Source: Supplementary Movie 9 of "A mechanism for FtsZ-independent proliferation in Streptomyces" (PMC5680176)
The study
The authors compare wild-type Streptomyces venezuelae, a bacterium that grows as branching filaments (hyphae) extending from their tips, with a mutant lacking the cell-division gene ftsZ. They use time-lapse microscopy to examine how the mycelium is organised inside and what happens when it is damaged.

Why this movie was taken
It is one of several wild-type examples (example 2), alongside movies of the mutant. Wild-type spores were loaded in a home-made agarose microfluidic device with channels about 1 µm wide, not visible in fluorescence; hyphae can escape into the space between agar and glass. The medium is GYM with 0.5 µg/ml FM4-64, a fluorescent membrane dye. Single panel, FM4-64 channel only, shown in greyscale (white = dye signal). Images every 15 min; 66 frames, so about 16 h if each frame is one time point. No clock or scale bar is visible in the first and last frames.

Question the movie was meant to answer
What membrane structures can be seen within wild-type hyphae over time, and in which hyphae and under what circumstances do they appear?

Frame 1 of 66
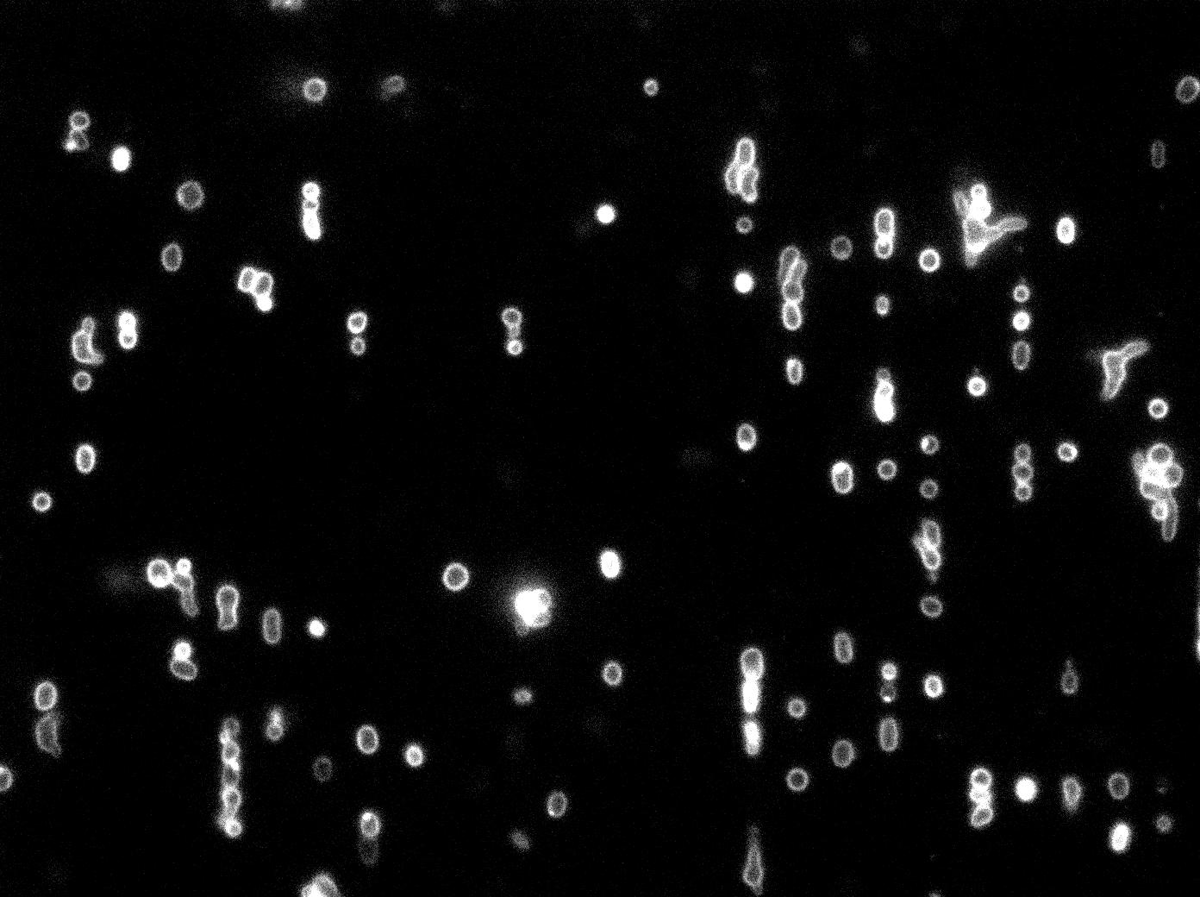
Streptomyces venezuelae grows as a mycelium: a spore swells, sends out a germ tube, and the tube extends at its tip, where DivIVA-based complexes are known to direct wall synthesis, branching later from its sides. In vegetative hyphae of the wild type, FtsZ builds occasional cross-walls that split the filament into long compartments without separating them, so damage to one compartment need not kill its neighbours. FM4-64 inserts into lipid membrane, so it should report the plasma membrane, cross-walls and any membrane folded or stacked inside the cytoplasm. The experiment asks which of these internal structures wild-type hyphae form, and when.

The population is now at germination. Most cells are round or oval spores with a thin membrane outline and a dark interior, lined up singly or in short rows along the unseen channels. Many oval ones are probably swelling, and a few have moved further: near the right side, germlings have put out short, thick germ tubes, some bent or forked. Within these outlines I see no clear cross-walls; lines between touching spores are simply abutting envelopes. Some spores stain brightly throughout, which could mean a leaky envelope that lets dye reach inner membranes, perhaps in dead or damaged spores, but one frame cannot tell.

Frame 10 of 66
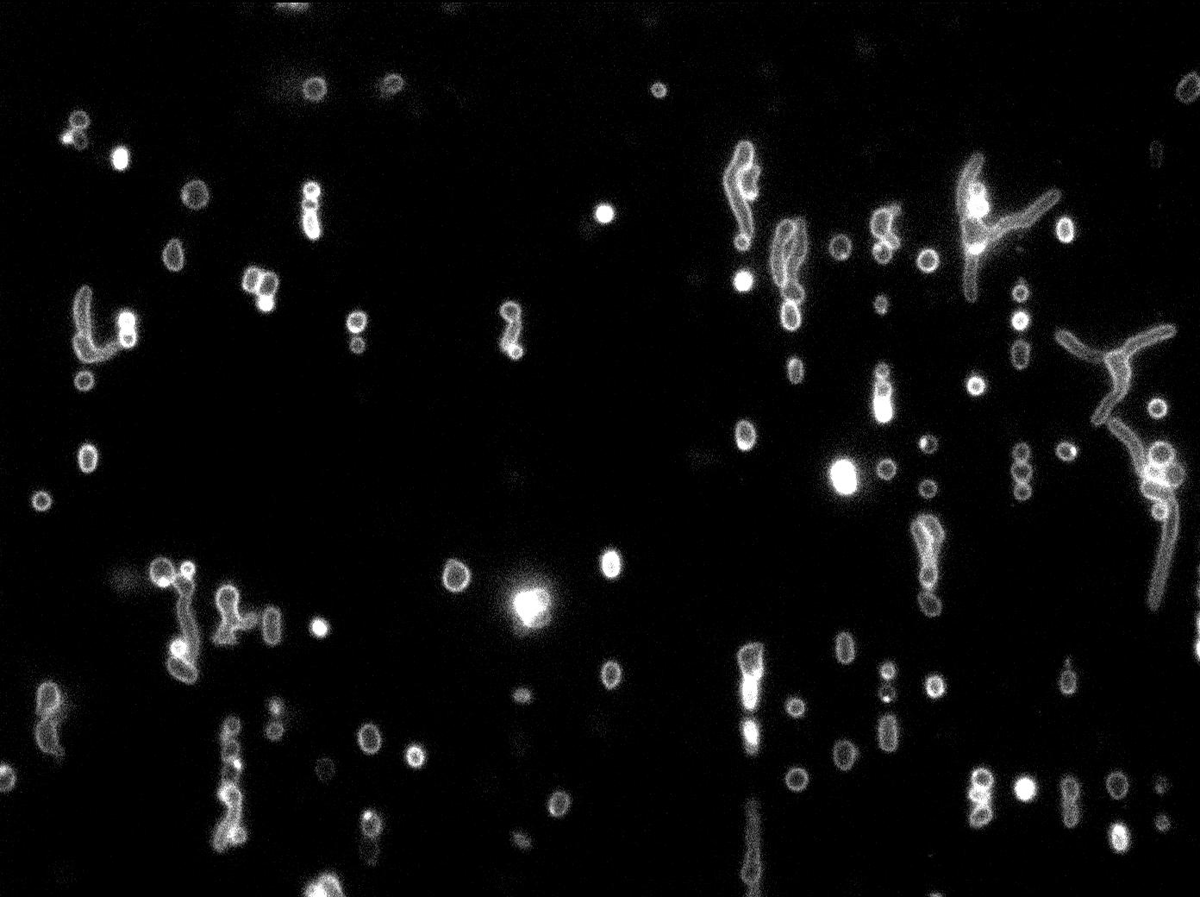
A minority of spores are now in outgrowth, building hyphae by tip extension. Over about two hours the germlings near the right side lengthened their germ tubes at the free ends while width stayed nearly constant, as expected if wall synthesis is confined to the tips. The forked germling now has three arms; the third was only a faint stub before. Arms that splay at angles have probably escaped into the gap between agar and glass, whereas other germ tubes extend along the channel line. Most round and oval spores hardly changed, so my earlier suggestion that many were swelling looks too generous; they may be dormant, slow or dead.

One spore filled with FM4-64 early in the interval and stayed bright without growing, which fits sudden envelope failure exposing inner membranes. In the branched germling above, the lower arm lengthened away from a bright patch at its base that was already there at the start. The patch is therefore not a product of this growth; it could be folded membrane, overlapping envelopes or a damaged spore beside the germling, and a cross-wall is less likely. The growing tubes show no clear cross-walls.

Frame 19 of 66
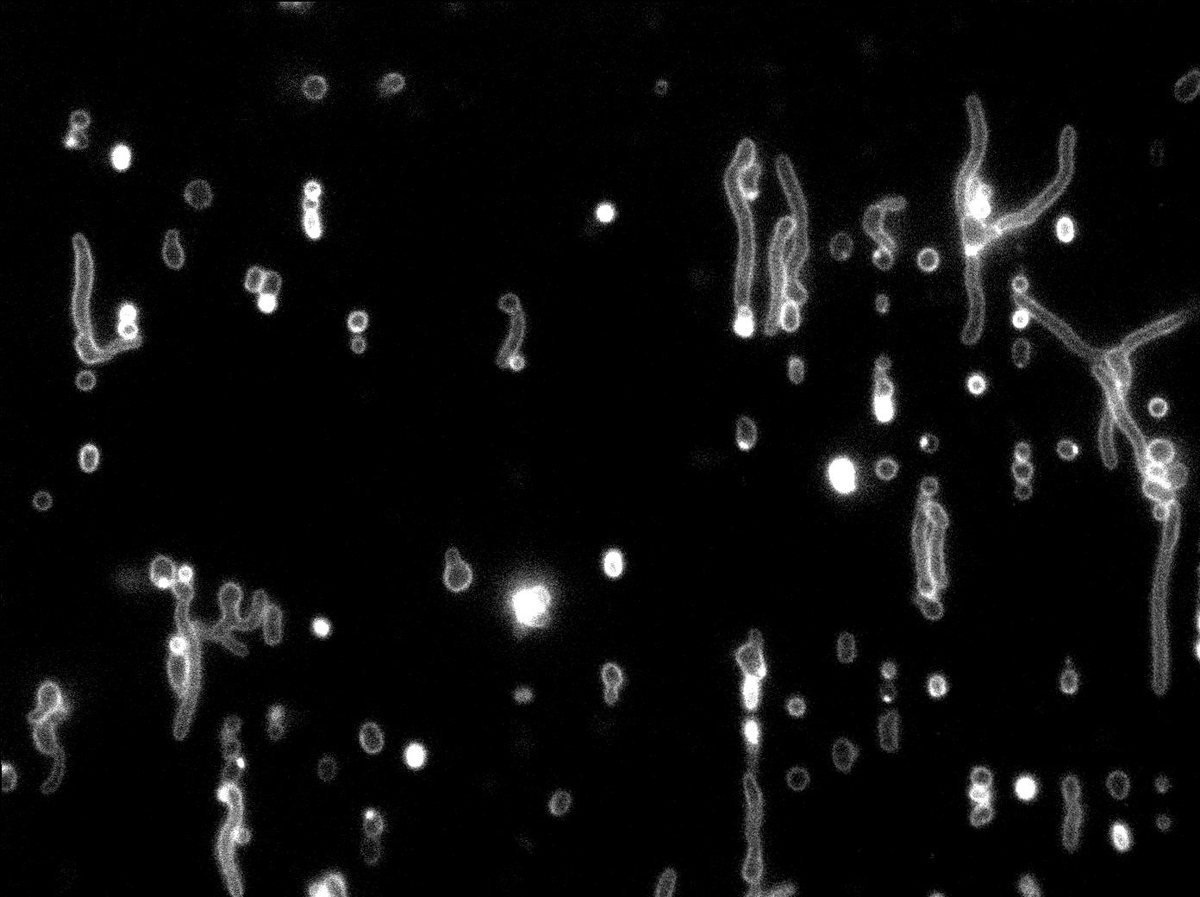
Established germlings keep building wall at their tips, and slower spores are now joining them. The long hypha at the far right advanced steadily by roughly five hyphal widths at nearly constant diameter. One arm of the branched germling above bent to run parallel to the channels, probably guided by a channel edge. To its left, a growing hypha pushed a brightly stained spore ahead of it along the channel; turgor-driven tip extension would supply that force.

Several ovals that had looked inactive have each put out a small bud, including the one left of the brightest central cluster. Germination is therefore asynchronous, and at least some of the spores I called possibly dormant or dead were simply slow.

Compartmentation may have started. A short transverse FM4-64 line formed at the base of the branched germling's right arm, beside the swollen spore body, sharpening around frames 14–17 (about 3.5 h) and then staying put. A cross-wall separating the arm from the spore is the simplest reading, although the crowded base leaves some doubt. The older bright patch below it persists too, but is blunter. Elsewhere, bright lines lie mostly where hyphae touch or cross, and I see no convincing internal membrane structures in the young hyphae.

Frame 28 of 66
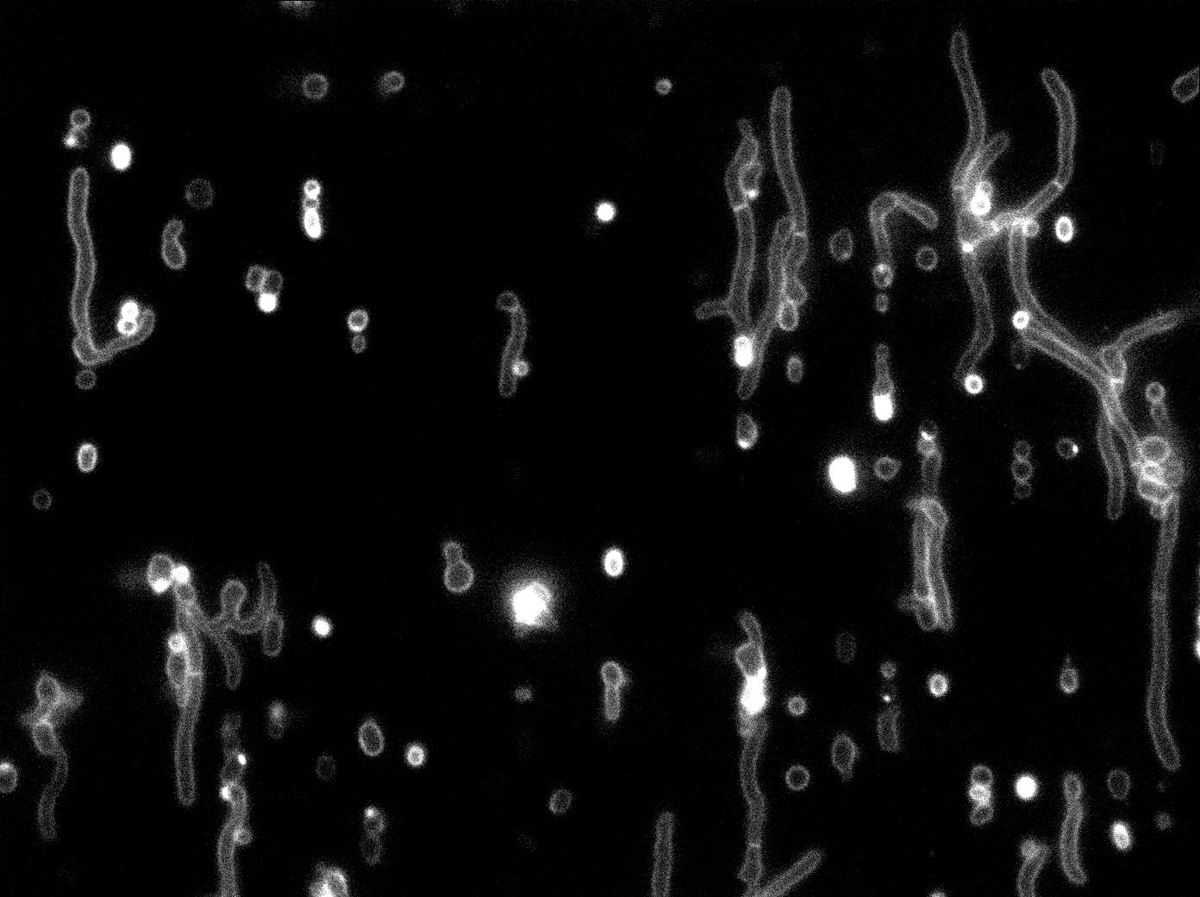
The older hyphae are now dividing into compartments. Thin FM4-64 lines span hyphae that were undivided: one near the crotch of the forked germling and one in the left arm of the branched germling above, both early in the interval, then a second in the branched germling's right arm and others in both long parallel hyphae to its left. Each appeared within one or two frames and stayed put, as expected of cross-walls, which in wild type need FtsZ. They lie well behind the tips, which kept extending, so septation closes off older hypha without stopping apical growth. The earlier patch at the branched germling's base is brighter and blunter than these lines, so I doubt that it is a simple cross-wall.

The left parallel hypha sent a branch out sideways, a new polar growth site probably marked by DivIVA. The forked germling did not branch here: the hypha now running alongside its older arm came from the spore cluster below, crossed over the germling's stem and followed the arm, so neighbouring germlings are interweaving. Apart from cross-walls, I see no convincing internal membranes in growing hyphae.

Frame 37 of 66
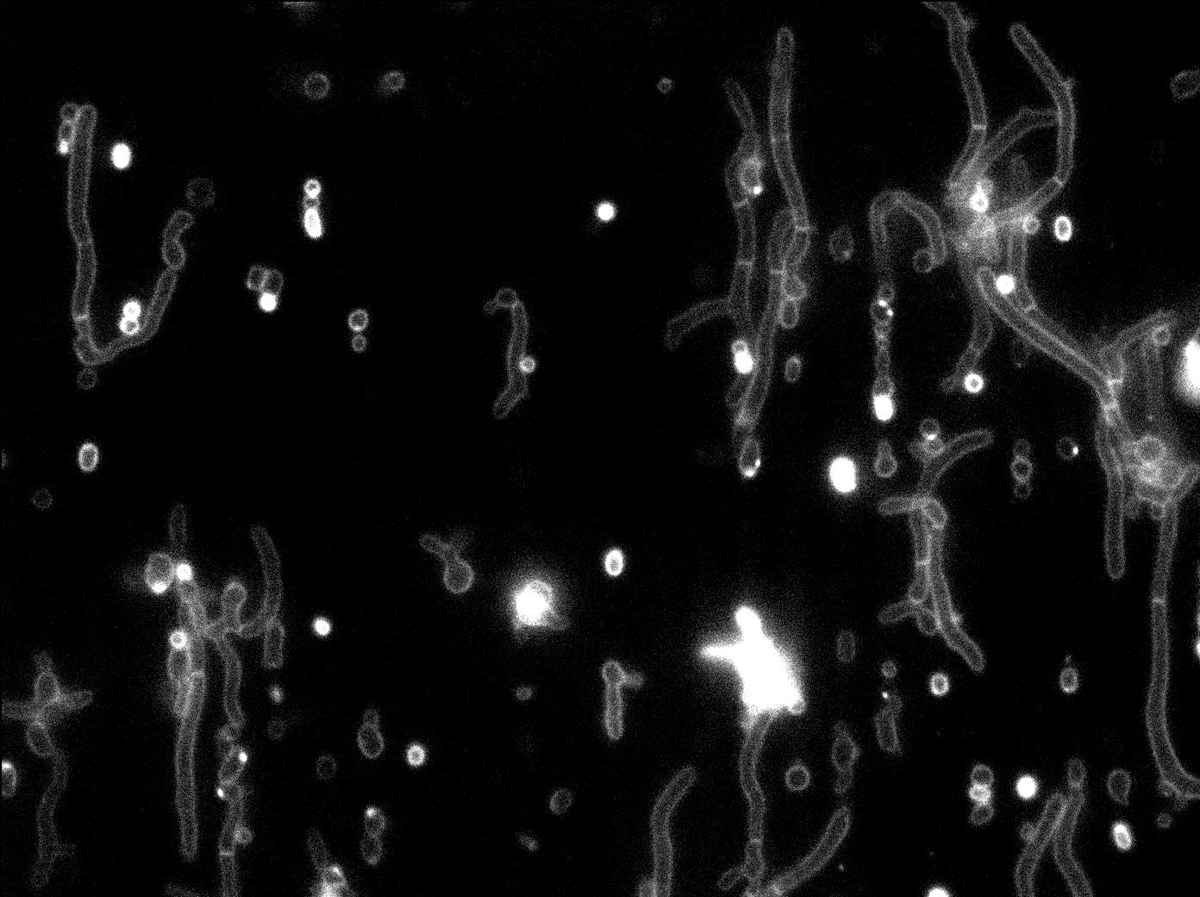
Membrane damage now stands out beside continuing growth. In the bright-spored germling at lower centre, FM4-64 signal climbed in steps, then flooded its stubby arms between one frame and the next, fitting envelope failure that exposes inner or collapsed membranes; saturation hides any structure inside. The hypha just below this mass keeps a thin outline and dark interior. It is a separate germling, which had grown up from its own spore to reach the bright spores hours earlier, so its survival shows that contact with a ruptured cell is not immediately harmful and says nothing about sealing by a cross-wall. A second intense mass appeared abruptly at the right edge, its source out of view.

Elsewhere, cross-walls accumulated behind advancing tips: in the left member of the central-right parallel pair, in the long arm of the L-shaped germling, and a second near the forked germling's crotch. Compartments are therefore being subdivided. The L-shaped germling's shorter arm grew to meet a neighbouring curved germling, with no evidence of fusion. Crowding now blurs the branched germling's basal patch. Apart from these bright masses and cross-walls, intact hyphae still show no convincing internal membranes.

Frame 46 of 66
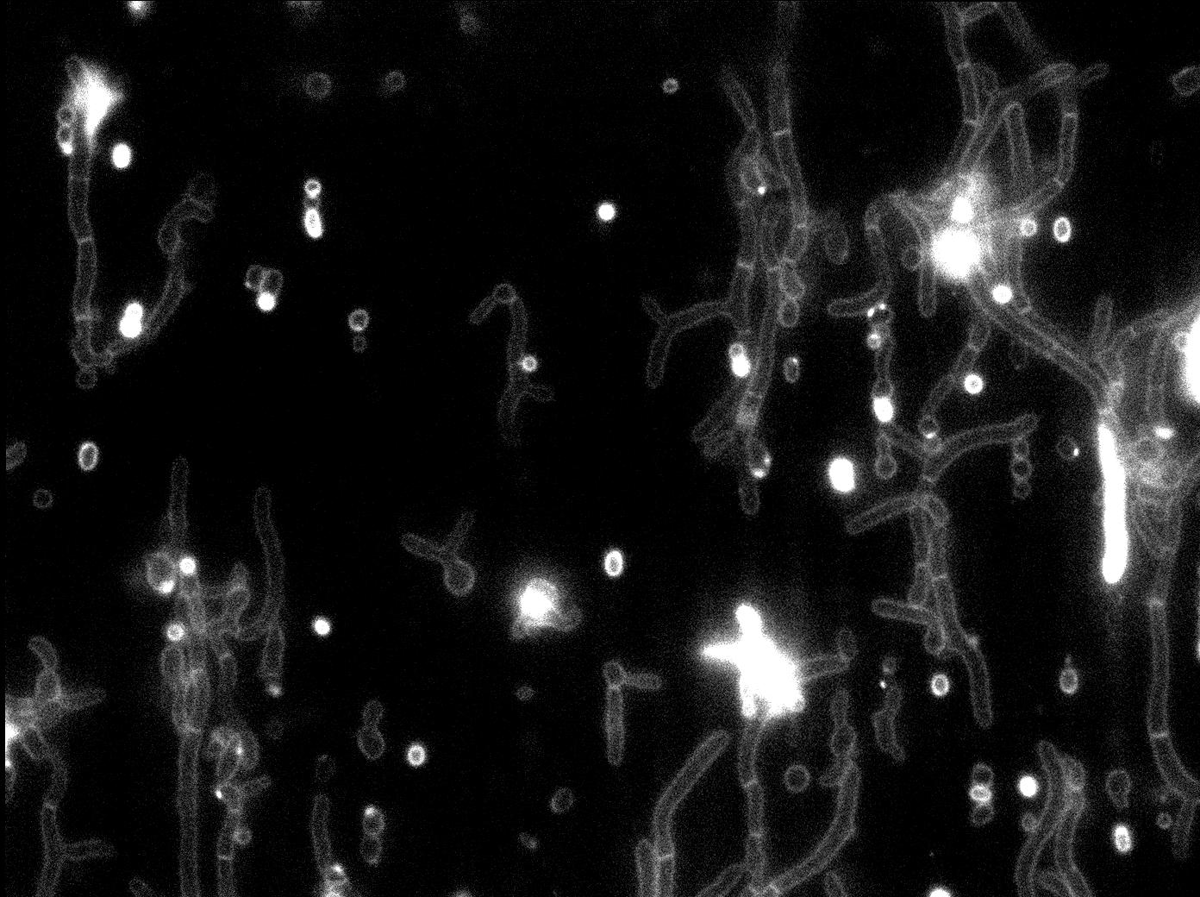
An individual compartment has failed while hyphae around it survive, which is what cross-walls should allow. The forked germling's long terminal compartment extended at a steady pace up to the frame before FM4-64 flooded it from end to end, within one 15-minute step (frames 42–43). Its tip drew back by about one and a half hyphal widths and then stopped, as expected if the envelope broke and turgor was lost, giving dye access to internal or collapsed membrane. The signal ends sharply near the cross-wall below the crotch, although another hypha crosses there and hides the exact join. Beyond it, hyphae keep dark interiors and a new branch near the junction kept lengthening, so septal sealing is the likely explanation.

The L-shaped germling's long arm had a different fate. An intense mass appeared against one side of its tip between frames 39 and 40, yet the compartment stayed dark inside, an outline reappeared beyond the mass and advanced, and a faint new transverse line began to cross it around frames 45–46. The compartment was evidently still alive; the mass may be locally extruded membrane or another cell's debris. A third mass appeared suddenly at the branched germling's base and enlarged; its source is hidden.

Elsewhere, growth, branching and septation continue. Saturation conceals any membrane architecture in damaged material, and intact compartments show no convincing internal structures.

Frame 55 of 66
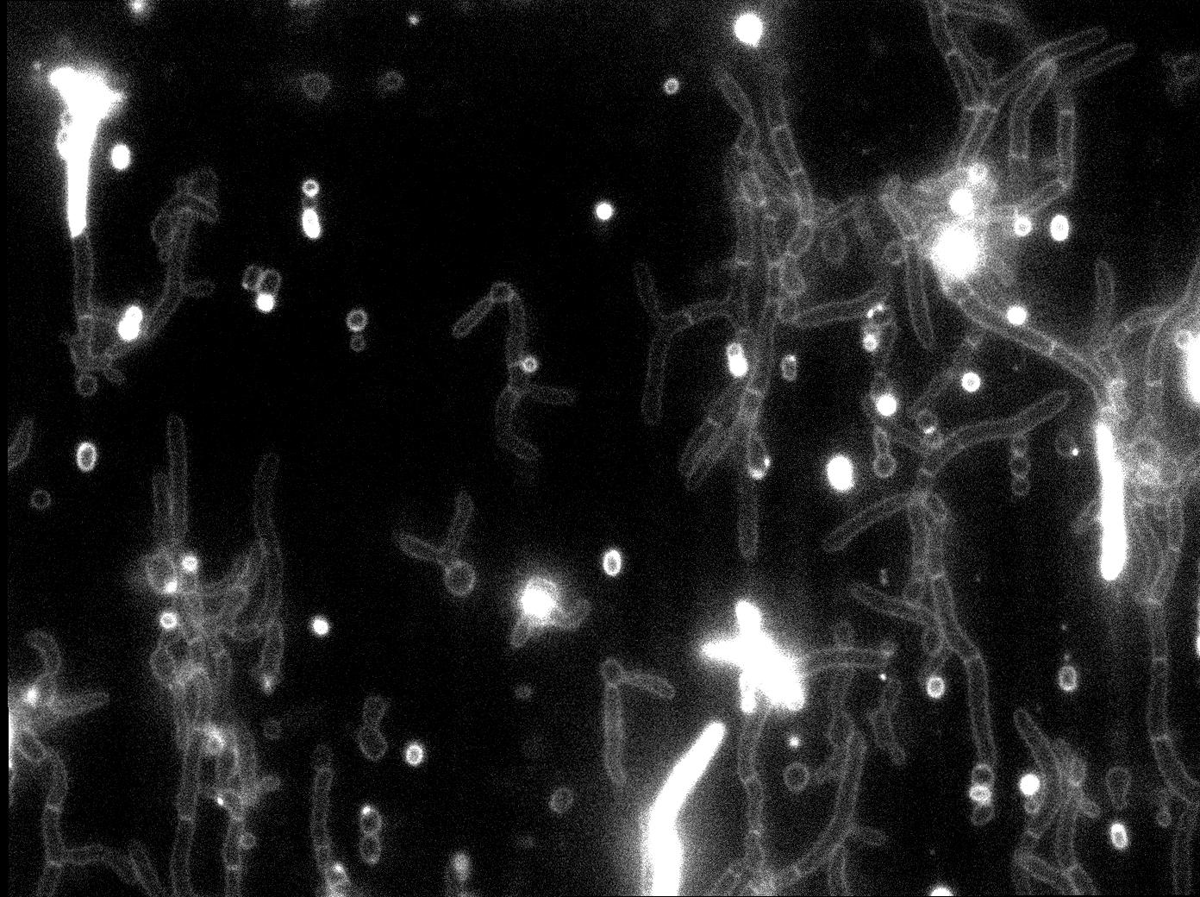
Two more hyphae have failed, and this time the flooding was not always stopped by the nearest cross-wall. In the L-shaped germling's long arm, the new transverse line had become distinct by frames 47–49. At frame 50, within one 15-minute step, FM4-64 flooded the tip compartment, passed the position of that young line and stopped at the older cross-wall behind it; beyond that the hypha keeps a thin outline and dark interior. The young line may have been an unfinished or leaky septum, or both compartments failed together. The older one evidently sealed. In other Streptomyces work, cross-walls have been argued to be permeable to some extent (PMC4909990), so the presence of a line need not mean a closed compartment.

Below, another hypha grew up to the lower-centre mass, then flooded between frames 53 and 54 as its tip drew back by one to two hyphal widths, fitting turgor loss. Its flooding also ran past a visible cross-wall, out of the field. Contact with debris may have contributed, or the timing may be coincidental; the older hypha beside it, in contact with the mass for much longer, stays dark. An intense round body also appeared at the top centre at frame 55.

Elsewhere tips advance, and a new cross-wall apparently subdivides the far-right long hypha. Intact compartments still lack convincing internal membranes, and saturation hides any in the flooded ones.

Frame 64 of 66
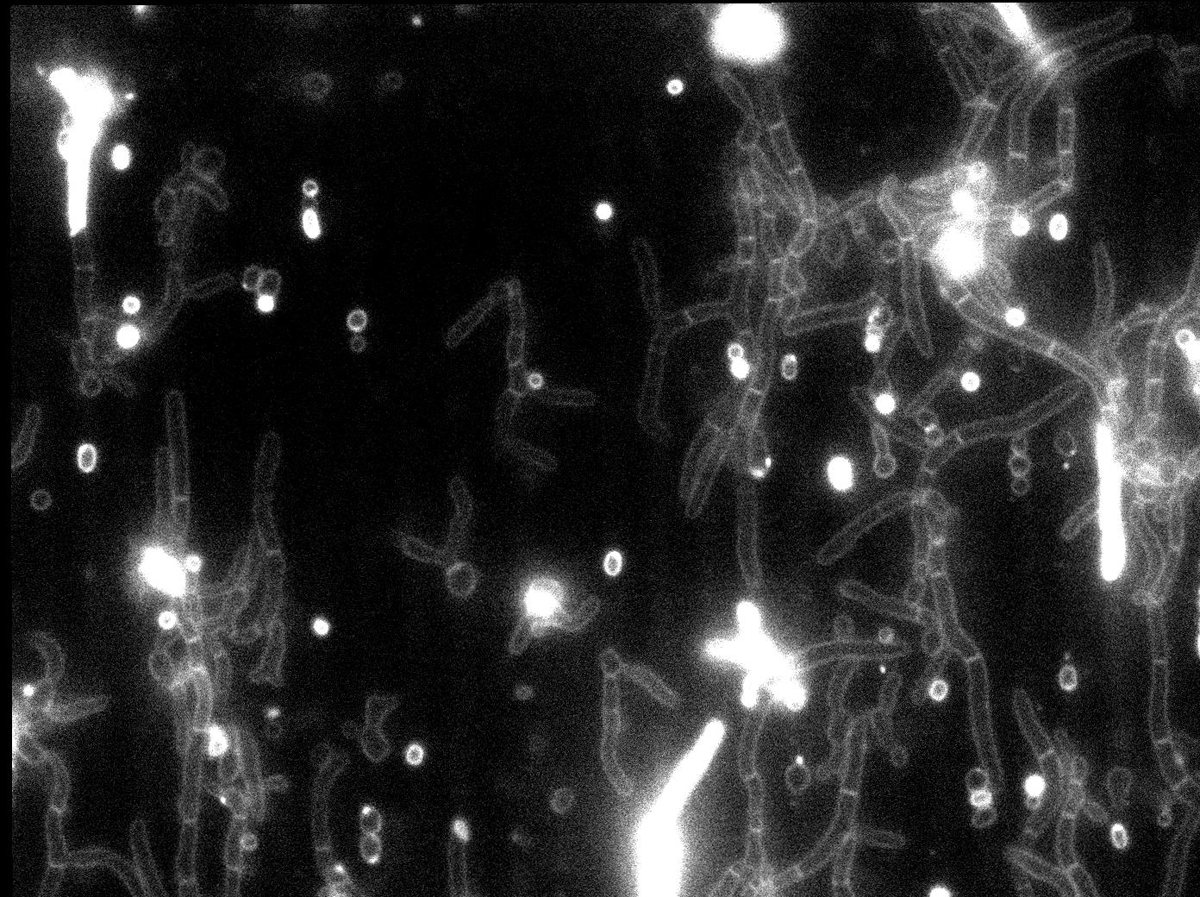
Compartments keep failing one at a time while the rest of the mycelium grows. In the crowded left-hand germling, a round swollen cell body, probably the old spore, became slightly irregular and then flooded with FM4-64 within about 15 minutes, as expected of abrupt envelope rupture. The hyphae beside it stayed dark inside, and two of them gained cross-walls, though overlap hides which are connected to it. About an hour after the hypha below the lower-centre mass flooded, the hypha lying alongside it flooded too (frame 58); it could be a branch of the same cell or a separate neighbour. A compartment entering from the top right also flooded late, its signal fading out near a crowded junction, while the bright body at the top centre swelled.

The L-shaped germling's older cross-wall has held for about three and a half hours. The compartment behind it is alive, since a fresh transverse line formed across it around frames 62–64, and a side branch on the other arm lengthened. Another hypha grew down toward the lower-centre mass, slowed within about one hyphal width of it and remains intact, as does the hypha that has touched the mass from below for many hours; contact alone is therefore not enough to cause prompt rupture. Intact compartments still show only envelope and cross-walls; saturation hides any membrane architecture in damaged ones.

